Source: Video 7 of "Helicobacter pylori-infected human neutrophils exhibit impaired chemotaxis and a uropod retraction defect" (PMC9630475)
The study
The authors ask how infection with the bacterium Helicobacter pylori affects migration of human neutrophils (PMNs) purified from the blood of healthy donors, and compare infection with drugs acting on the actomyosin machinery.

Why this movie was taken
It is one of a set testing drugs with and without infection. These neutrophils are uninfected, were assayed at 4 hours, and were treated with 15 µM Y-27632, an inhibitor of the kinase ROCKII, at time zero. Live imaging is in an EZ-TAXIScan chamber, as a single view with no fluorescent marker described. Cells were loaded in the top chamber and 1 µM fMLF, a chemoattractant, was injected into the bottom chamber, so the gradient rises downward. Each channel was imaged 3 times per minute (about 20 s apart) for 60 min; the file has 181 frames. No clock or scale bar is visible.

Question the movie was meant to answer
How do neutrophils treated with Y-27632 move and what shapes do they take in an fMLF gradient?

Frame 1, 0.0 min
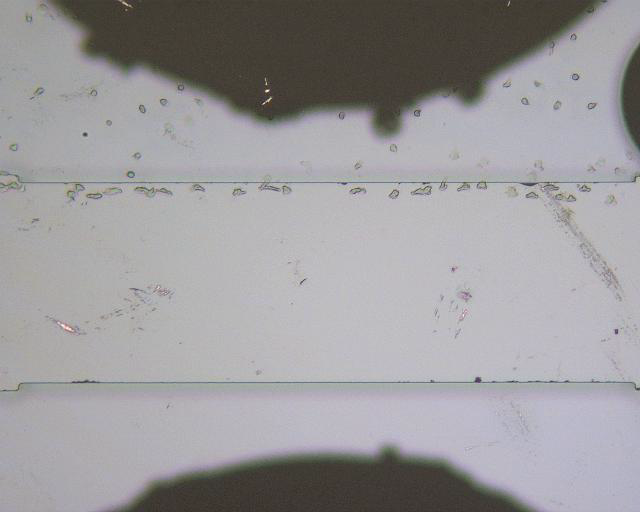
These are human blood neutrophils waiting at the start of a chemotaxis channel, about 4 h after Y-27632 was added. Neutrophils normally sense fMLF through the Gi-coupled formyl peptide receptor FPR1. Rac-driven actin polymerisation then pushes out a leading edge toward the higher concentration, while RhoA, ROCK and myosin II contract the rear, suppress side protrusions and pull the uropod off the substrate. Y-27632 blocks ROCK, so the movie tests what remains when the front can still sense and protrude but rear contraction is weakened. In other work on neutrophils, this leaves long, poorly retracted tails.

For now the population has barely entered the channel. Most cells sit in a row just inside its upper edge, and the floor toward the fMLF source is essentially free of cells. Neutrophils still in the loading well are mostly small and round or oval, whereas those under the edge are irregular, angular and often stretched along it. That difference probably reflects confinement in the shallow gap together with early spreading, and perhaps weakened cortical contraction, but a single frame cannot separate these. No cell yet shows a clear long tail, and the row itself probably results from loading, so it is not evidence of directed migration.

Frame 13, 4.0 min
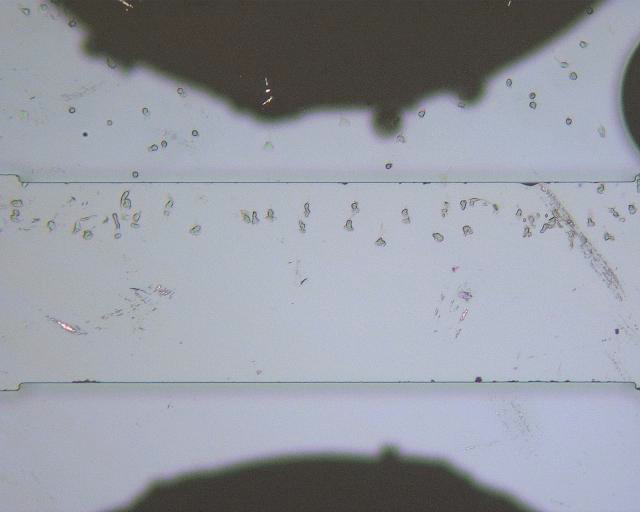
The neutrophils now polarise and advance toward the fMLF source, so sensing and front protrusion still work with ROCK inhibited. They do so in two phases. Over the first 1.3 min many cells elongate along the channel edge, some into thin bands, with little advance. From about 2 min the row breaks up as cells turn into the channel, and by 4 min the leaders have crossed nearly a third of it. The early sideways stretching probably precedes a steep gradient, with Rac-driven fronts pulling along the edge until fMLF biases them. Untreated neutrophils in the same study also stretch briefly along the edge, though less far, so the behaviour itself does not need the drug.

Weakened contraction may still show in cell shape. One stretched cell bows into an arc, its two ends leading toward the source while its middle thins, as if two fronts compete and neither is retracted. The leading cell has a broad front and a thin trailing tail, consistent with poor uropod release. Other cells remain compact, however, and at this stage most resemble untreated cells in length.

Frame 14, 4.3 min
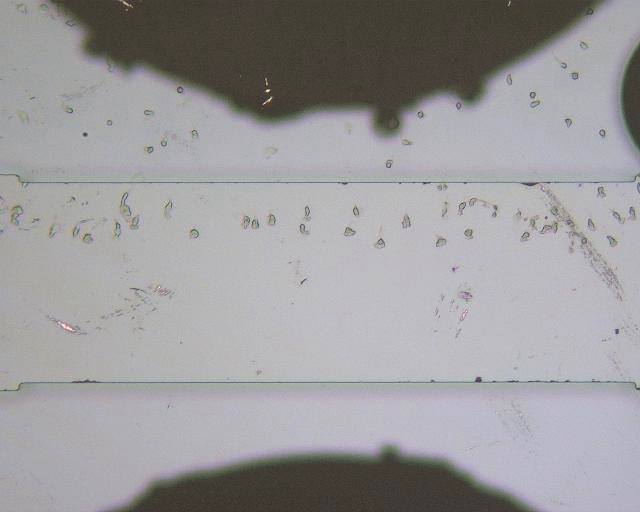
The neutrophils keep advancing toward the fMLF source, but unevenly, with fronts and rears out of step from cell to cell. Over these 20 s several cells move up to about half a cell length. One just behind the leader spreads from a narrow body into a broad, angular front, and another changes from a lumpy, two-part outline to a wedge with its narrow end trailing. Rac-driven actin assembly probably widens these fronts while the rear follows.

The leader barely advances, yet its thin tail looks slightly shorter. Some rear retraction therefore seems possible under ROCK inhibition, through residual myosin activity, membrane tension or simple loss of adhesion, although so faint a tail is hard to measure. The bowed cell remains stretched between its two ends, so neither front has won and neither has been pulled in. Two cells newly visible just under the upper edge suggest that recruitment from the loading well continues.

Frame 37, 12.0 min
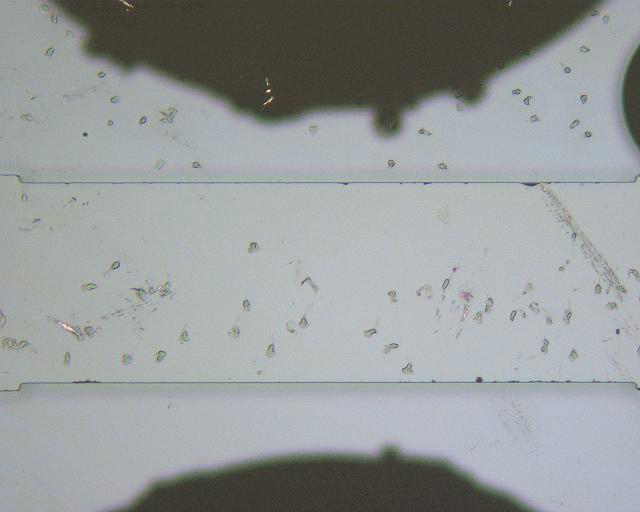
Steady, directed migration now dominates: ROCK inhibition has not stopped these neutrophils from reading the fMLF gradient or converting it into forward travel. The band moves from near the upper edge to the lower half of the channel, and its leaders almost reach the far edge. Assuming the usual 260 µm channel, the middle of the band advances about 15 µm/min and the leaders nearly 19. Both are at least as fast as in the study's untreated recording (about 12 and 14), which fits another report that Y-27632 leaves human neutrophil motility largely intact (PMC3760889). Few followers enter; one that appears near 9 min heads straight inward.

The bowed cell resolves its conflict. By 7 min one end leads and the other has become a long tail, which shortens over the next 2–3 min behind a broad front. That strengthens the case for eventual rear release, probably by membrane tension and leftover contractility; faint material behind may be shed tail. Other cells also carry thin tails, and new arched and stretched shapes appear by 10.7–12 min, so incomplete restraint of competing fronts remains plausible. Untreated cells arch and trail tails occasionally too, so the drug could only exaggerate this.

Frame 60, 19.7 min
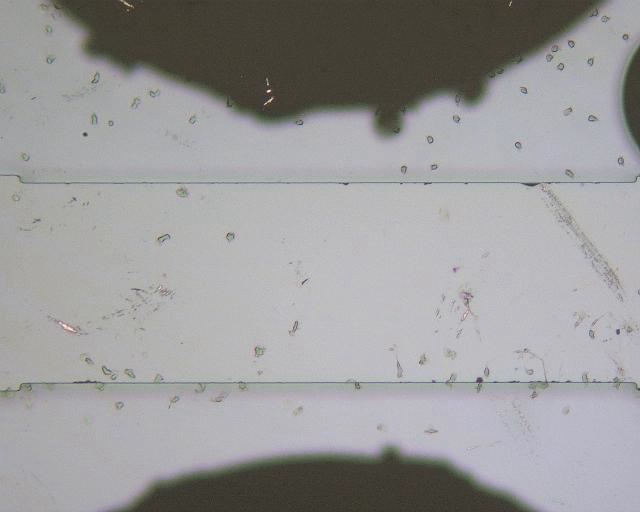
Most of the first wave now completes chemotaxis. Cells reach the far edge from about 13 min, some are in the source well by 14.7 min, and roughly a dozen or more have crossed by 19.7 min. One traceable cell drifts only about 7 µm/min beyond the edge (assuming a 260 µm channel), probably because the well is deeper and the gradient flatter there, perhaps with receptor desensitisation. Sparse newcomers still head inward, so guidance persists.

Rear retraction lags front advance most clearly in the late cells. Two neighbouring arches stand side by side at 12.3–13 min, and by 14 min a thread joins their bodies. As the outer bodies keep advancing, at 17 min a bridge roughly 100 µm long connects them, with a third body hanging from its middle. The thread then parts from one outer body, which continues to the edge as an intact, compact cell; the strand shortens and by 19.7 min trails behind the other, at the far edge. Bodies that separate whole favour two or more tethered cells over one cell with rival fronts, although weak RhoA–ROCK–myosin II retraction could prolong either link. A smaller arch resolves into a tailed cell within about a minute, so release is delayed rather than abolished.

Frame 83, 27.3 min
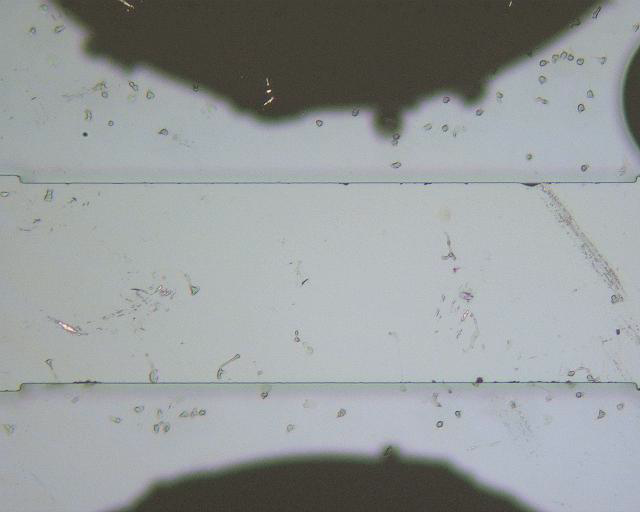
The remaining neutrophils keep climbing the fMLF gradient, and lagging rear release still shapes their travel. Most of the first wave has cleared the channel, and about 20 cells are now visible in the source well. The long strand at the far edge disappears by about 23 min as its cell crosses, supporting delayed release there. Release is not universal, however: another cell crosses at about 21 min and parks just beyond the edge, while its thread, tipped by a small bead, stays stretched some 60 µm back up the channel at 27.3 min (assuming a 260 µm channel).

A newcomer forms an arch at 23.3 min, but one end leads by 24.7 min and draws the other out as a tail. By 27.3 min its front has forked again while the thin tail persists. Winning one contest evidently does not secure a single front, perhaps because ROCK–myosin tension is too weak to suppress rival Rac-driven protrusions.

Another cell slows from over 20 to about 10 µm/min, and a tail becomes obvious near the end. Rear drag could explain this, though local adhesion could too. A mostly compact cell nearby averages over 20 µm/min, so slowing is not universal. Several cells nearing the far edge also trail narrow rears.

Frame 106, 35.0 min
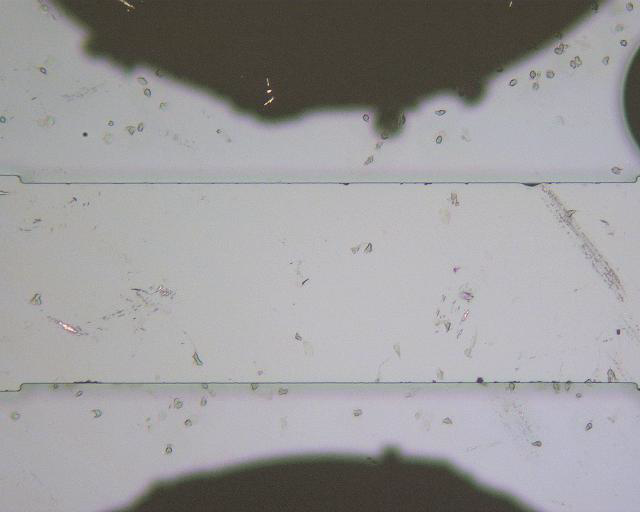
Chemotaxis continues as a sparse stream, but unreleased threads now shape travel, and one even reverses it. The cell parked beyond the far edge returns into the channel at about 31 min and by 35 min has moved about 40 µm away from fMLF (assuming a 260 µm channel). Meanwhile the slender tip of its thread crawls a similar distance toward fMLF and reaches the edge. The two ends exchange places, as if the thread ran round an adhesion. The tip probably has its own Rac-driven front and helps haul the body back; contraction of the thread could contribute.

A second linked pair forms at the entrance. A slender body drops into the channel at 30.3 min, joined by a thread to a larger body still in the loading well, which enters at 33.7 min. Only one compact body is seen there beforehand, so this is probably one cell with two fronts.

The forked cell pulls in its long tail by 28.7 min, so release can be quick, but it sprouts several projections by 30 min and veers sideways. The cell that was slowing recovers to about 17 µm/min, then drops below 10 after about 31.7 min with its thin tail. Two other cells slow as well, one from about 25 to 13, so desensitisation may contribute. A newcomer at about 20 µm/min widens into an arch at 33.7 min, then appears as two side-by-side bodies.

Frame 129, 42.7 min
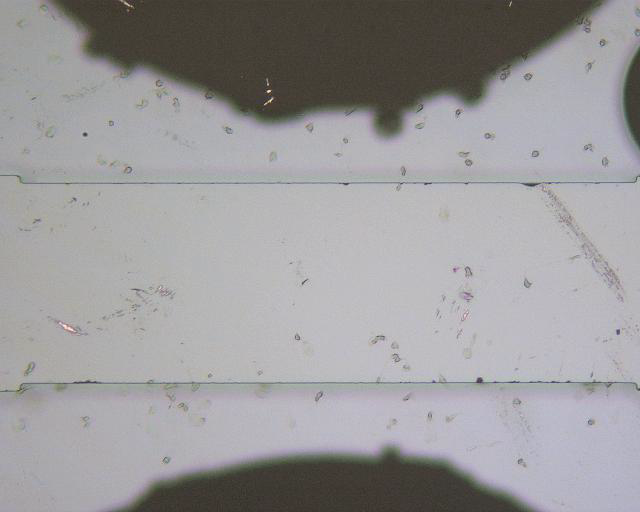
The stream of neutrophils thins and slows, but guidance persists while fronts still split and resolve. The two side-by-side bodies close into one by 37.7 min and become a narrow, elongated form by 38.7 min. This favours one cell with rival fronts over two cells, though overlap is possible. It averages about 16 µm/min (assuming a 260 µm channel), then arches again by 42.7 min. Repeated splitting fits weak ROCK–myosin restraint of Rac-driven protrusions. The pair that entered on a thread stays linked: its larger body crosses the debris streak and advances about 14 µm/min after 37 min, while the slender end, now behind, follows more slowly.

Local contact also shapes travel. A central cell slows to about 5 µm/min after 38.7 min, stretching and bending against debris before slipping past as a compact body. That arch may therefore owe more to an obstacle than to the drug. The formerly star-like cell moves farther sideways than toward fMLF. The cell hauled back from the far edge rounds up and stalls nearby, its thread still running to the edge, so a mechanical tether is the likeliest reason. Another cell, however, speeds up to about 17 µm/min, and newcomers reach the entrance, so responsiveness is not lost throughout.

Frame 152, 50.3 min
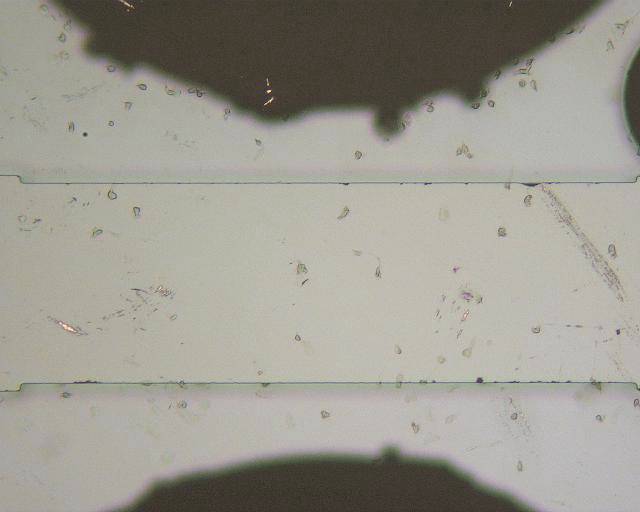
The neutrophils still respond to fMLF, and a fresh group of about eight now occupies the upper half of the channel. One compact newcomer covers about 25 µm/min (assuming a 260 µm channel). Another enters near 44 min as a single outline, becomes lobed, and widens into an arch by 47 min. One end leads as a narrow body with a thin tail, averaging about 15 µm/min, but the other end does not disappear: by 50.3 min it is a small separate-looking body about 37 µm away, still on the thread. This single-outline origin favours one neutrophil maintaining two Rac-driven fronts.

The clearest trailing defect is in the cell that entered on a thread near 31 min. Its body advances about 13 µm/min until 47.7 min, then stalls. The strand's slender far end keeps descending until the two lie level, roughly 90 µm apart, joined by a beaded thread. A passive tail should not advance independently, and this end led the way into the channel, so it is probably a second front or a nearly severed fragment that still crawls. Weak ROCK–myosin II tension could permit this, though two tethered cells are possible. Elsewhere, a cell reaches debris by 45.3 min and lingers for several minutes, so not every stall reflects rear drag.

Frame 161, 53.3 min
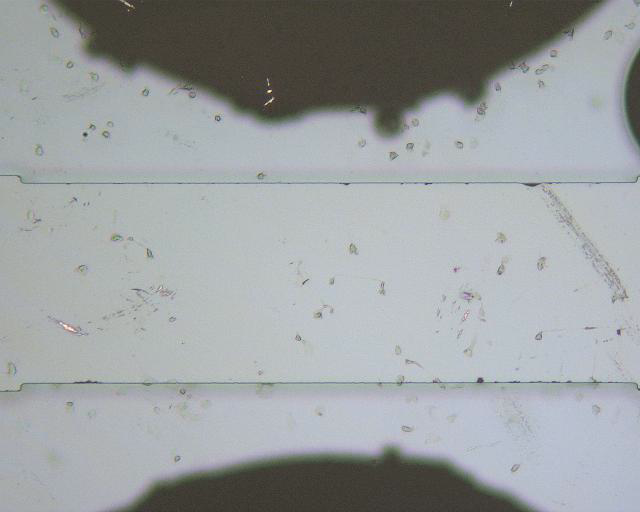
The neutrophils keep migrating toward fMLF, and the one that arched at 47 min is now being pulled apart by its own advance. In mid-channel its two ends, a larger tailed body and a smaller piece, separate from about 37 to 66 µm (assuming a 260 µm channel), joined by a fine thread. The small piece descends and moves sideways at roughly 17 µm/min while the larger body slows to about 7. Since both ends came from one outline, such crawling strengthens the idea that Rac-driven fronts can coexist in one neutrophil when ROCK–myosin II tension is weak, though two cells that entered overlapping cannot be excluded.

The older tethered cell stays nearly stalled. A thickening on its strand slides about 25 µm away from the body, perhaps cytoplasm being drawn along the thread, and no rear recoil occurs. Nearby, one cell reaches the debris streak's tip and branches there, and another stretches off debris, so adhesion also shapes these forms. Others still travel at about 15–27 µm/min, so delayed release does not slow every cell.

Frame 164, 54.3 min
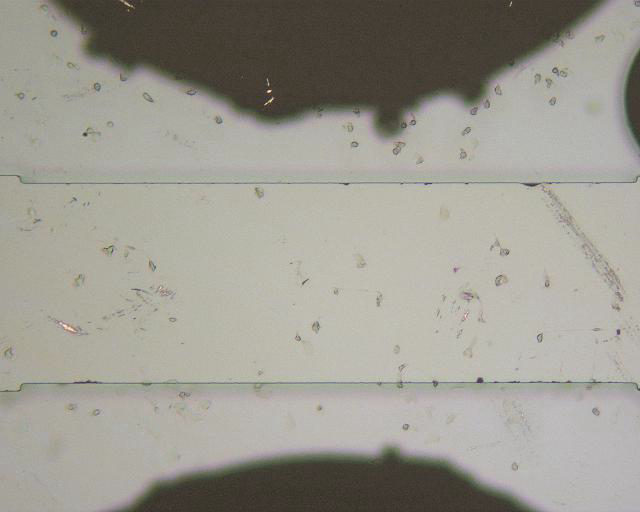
The neutrophils keep climbing the fMLF gradient, and over this minute several take back extra extensions, so contraction or membrane tension persists under ROCK inhibition. The mid-channel tethered pair reverses its earlier stretching: the thread shortens steadily from about 66 to 56 µm (assuming a 260 µm channel) while both ends advance 12–15 µm. That fits a shared tether under tension, but not which end will win. Nearby, a two-pronged cell narrows, then becomes compact, advancing about 16 µm, and the cell branched at the debris tip draws in its arms within 20 s.

New extensions appear meanwhile. One cell in the upper channel stretches into an arch, then shows a compact leading body with a narrow piece behind, while its neighbour curls into a crescent. A third covers about 25 µm despite a thin tail. The older tethered cell stays stalled, with the thickening on its strand only slightly farther away. Fronts thus keep splitting and resolving, consistent with weak ROCK–myosin II restraint.

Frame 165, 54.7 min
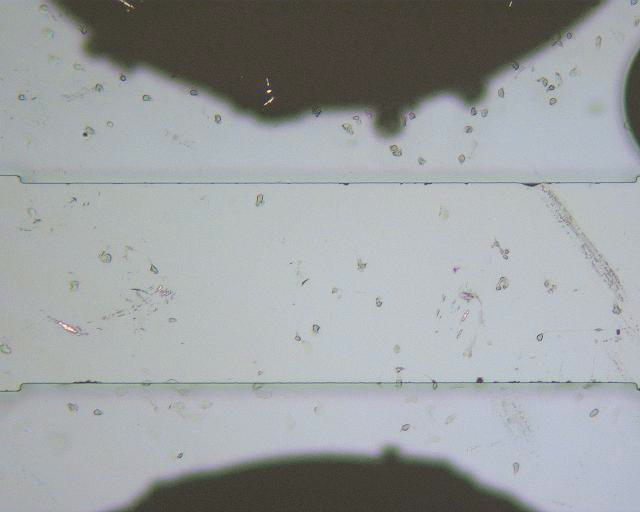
The neutrophils are remodelling their fronts faster than they travel. Over these 20 s several shift only a few micrometres toward fMLF while their outlines change sharply. In the upper half of the channel, the cell that had been descending with a thin tail no longer shows it and has become a broad, lobed form almost split in two. The crescent neighbour also becomes lobed, and the former arch now shows two small rounded lobes at its leading end, with a strand behind. Losing a tail while the front divides suggests that rear release and front restraint are separable. Residual tension can probably still free a rear, but weak ROCK–myosin II allows several Rac-driven lobes to coexist. Overlapping cells remain possible.

The mid-channel tethered pair stops shortening, staying about 56–58 µm apart (assuming a 260 µm channel), so neither end has won. The older tethered cell remains stalled. Elsewhere, a cell at the upper channel entrance lengthens as it advances about 10 µm, so the response to fMLF persists.

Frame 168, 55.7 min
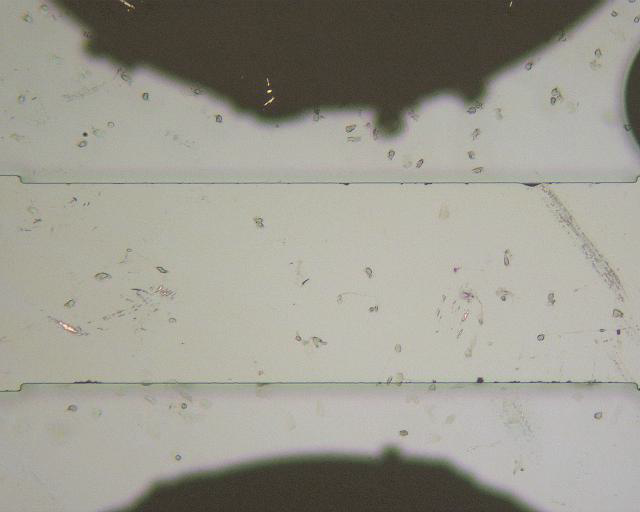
Over this minute the neutrophils settle some competing extensions and form others, so ROCK inhibition seems to destabilise the single front without blocking guidance. The former arch draws in its strand within about 40 s, and its lobes give way to a narrow body aligned with the gradient. Its crescent neighbour instead stays spread and lobed, advancing roughly 13 µm (assuming a 260 µm channel). Forking need not slow travel: the cell near the entrance turns lobed yet covers almost 30 µm.

The mid-channel pair resumes shortening, from about 58 to 46 µm. Its thread now bows behind both ends, which fits two Rac-driven fronts pulling one cell forward while the adherent middle lags, though two cells remain possible. Farther down the channel, a compact cell spreads sideways into several lobes, and another becomes a crescent at the far edge, then two lumps. The older tethered cell remains stalled without recoil, its strand's thickening only about 5 µm farther away.

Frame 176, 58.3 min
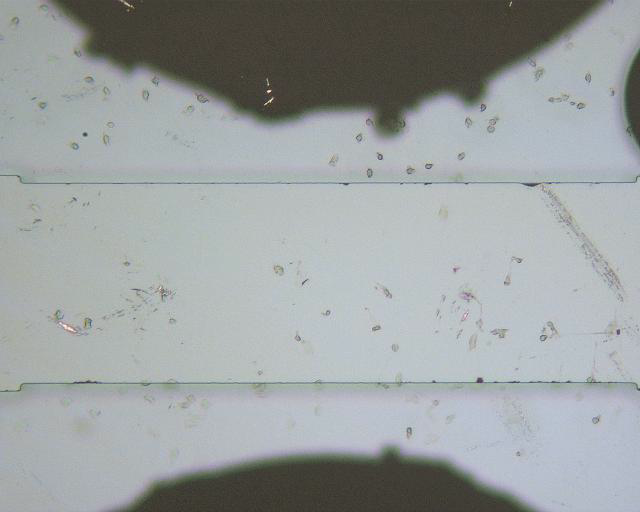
The neutrophils still climb toward fMLF, and the mid-channel pair now comes apart instead of resolving. Its ends stretch again from about 46 to 60 µm (assuming a 260 µm channel), and between 57.3 and 57.7 min the joining thread parts close to the smaller piece. The freed thread is then drawn toward the larger body, which keeps it as a shortening tail, while the smaller piece stays coherent. Two Rac-driven fronts probably outpulled a thin link that weak ROCK–myosin II retraction had failed to gather in, and the recoil shows that the thread was under tension. Because the pair came from one outline, one cell shedding a motile fragment is the likelier reading, but without a nuclear label two cells remain possible. An untreated pair in the same study also snaps its thread, so the event does not need the drug.

The former arch becomes lobed, opens into a C by 57.3 min, then forms two bodies joined by a thread, about 33 µm apart, so resolved fronts can split again. Its former crescent neighbour still averages about 20 µm/min while lobed, so instability need not slow travel.

The older tethered cell stays stalled; its strand persists, but an arriving neighbour obscures the thickening. Another cell spreads around its body, so contact may shape that arch. The upper channel has emptied, though cells gather above its entrance.

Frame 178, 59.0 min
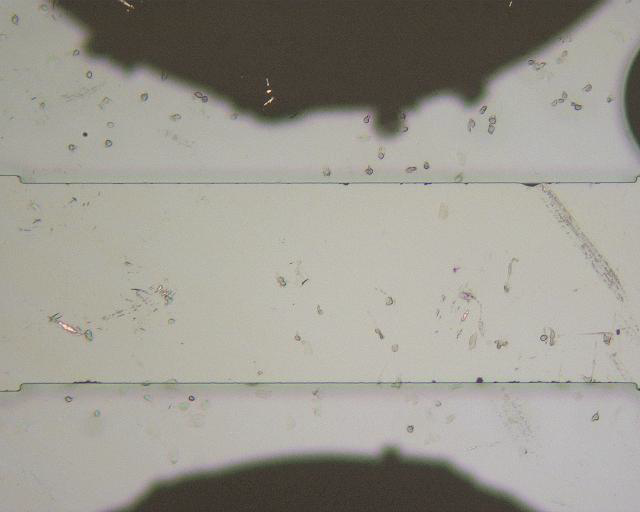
The neutrophils keep advancing toward fMLF while the former arch begins to resolve again, favouring its leading end. That end briefly turns Y-shaped and moves about 8 µm (assuming a 260 µm channel), while the rear body loses its rounded form and becomes a hooked strand with a slender thickening. Cytoplasm probably drains toward the stronger Rac-driven front, which favours one cell over two, although release is incomplete.

Front instability still does not prevent travel: a lobed cell near the debris becomes compact, then lobed again within 40 s, advancing about 15 µm. The separated mid-channel pieces now behave differently. The larger body keeps advancing with the remains of the thread behind it, whereas the smaller piece stays coherent and drifts about 9 µm sideways without descending, so it still moves but no longer tracks the gradient clearly.

The older tether survives a neighbour passing beneath it, and its stalled body does not recoil. The cell spread around that body gathers into a narrow band beside it, again suggesting that contact shapes its form. Cells remain above the entrance, leaving the upper channel empty.

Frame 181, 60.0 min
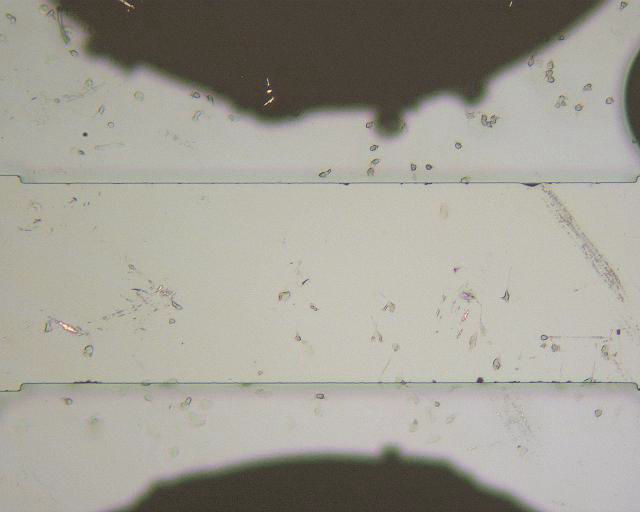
The former arch now nearly finishes resolving into one cell, ending the hour with guidance intact but rear release slow. Its hooked strand straightens and loses its thickening within 20 s, then thins to a faint thread whose far end stays almost in place, while the leading body advances about 10 µm (assuming a 260 µm channel) and spreads into a three-cornered front. Cytoplasm probably drains forward before the adhesive rear lets go, which further favours one cell over two.

Neighbours show the same shape instability without arrest. The lobed cell near the debris becomes compact and advances about 25 µm, whereas a mid-channel cell forks into two lobes. The older tethered body remains stalled and its thread persists, even as the cell beside it moves on. Another cell, on the opposite side of the channel, has dragged a beaded thread since about 52 min and still does, now over 70 µm long.

Overall, these Y-27632-treated neutrophils still chemotax but often split fronts and trail threads. Untreated cells in the same study also arch and form threads, though fewer of them, and most treated cells are no longer than untreated ones. Weak ROCK–myosin II restraint would therefore exaggerate a normal event rather than create a new one.

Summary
Human neutrophils sense fMLF through FPR1. Rac-driven actin then extends the front, while RhoA–ROCK–myosin II normally restrains rival fronts and retracts the rear. With ROCK inhibited by Y-27632, these cells still sensed the gradient and advanced. The starting row, just inside the channel at 0 min, stretched sideways and then turned toward the source from about 2 min. Between 4 and 12 min leaders averaged nearly 19 µm/min and the middle of the band about 15 (assuming a 260 µm channel), and most of the first wave had crossed or was crossing by 19.7 min. A sparser stream followed, with a fresh group by 50.3 min.

Cells repeatedly arched, forked and trailed threads. Most extra extensions resolved within minutes, as the last arch nearly did by 60 min, but several threads did not release. One pair stayed linked from about 31 min to the end. One cell past the far edge was drawn back about 40 µm against the gradient at 31–35 min. A cell that entered as a single outline near 44 min stretched into a pair whose thread parted at 57.3–57.7 min. Weak rear contraction and weak front restraint probably favour these shapes, with residual myosin activity or membrane tension still freeing many rears.

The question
The movie answers the descriptive question clearly, but the drug's effect only partly. Treated neutrophils move persistently toward fMLF, many at about 10–25 µm/min, though some stall or veer. Shapes range from compact bodies to arches, forks, lobed forms and cells with long thin tails. The 4–19.7 min frames show directed travel, 19.7 min a long strand at the far edge, 50.3 min tethered and tailed cells, 54.7 min lobed forms, and 60 min a three-cornered cell with a thread. Compact cells migrate alongside them throughout.

The study's untreated 4 h recording helps with attribution. Its first wave is no faster (leaders about 14 µm/min), and similar fractions of cells exceed 30 µm in length (15% untreated, 16% treated, at 4–13 min), whereas the blebbistatin recording reaches 26%. Untreated cells also arch, and one pair snaps a long thread near 36 min. Detectable threads are commoner with Y-27632, about 0.11 against 0.03 per cell body after 30 min, but a few persistent tethers dominate that count and there is one recording per condition. Another study found longer or undetached uropods with little loss of motility in Y-27632-treated human neutrophils (PMC3760889). The drug therefore probably makes release failures more frequent without blocking chemotaxis.

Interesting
First, both ends of some stretched cells advance. The mid-channel pair came from one outline, and its smaller piece stayed coherent and kept moving after the thread parted. One neutrophil may sustain two fronts and shed a motile, perhaps anucleate, fragment. Confidence is moderate, since two cells entering together could look the same. Nuclear and membrane dyes with faster imaging would decide.

Second, threads can transmit force. A parted thread was drawn toward one body, and the cell hauled back from the far edge moved away from fMLF while its slender end crawled toward it. I am fairly confident of the movements, but not of whether crawling or contraction supplied the pull. Blebbistatin, altered integrin adhesion and labelled myosin light chain, compared with untreated cells, would test this.

Third, several later cells slow or drift sideways, while newcomers often travel straight and fast. Tethers and debris explain some stalls; gradient decay or FPR1 desensitisation could explain others. Confidence in the difference is moderate, since few cells were tracked. Tracking all cells with a fluorescent gradient tracer, refreshed fMLF and a clean chamber would separate these causes.

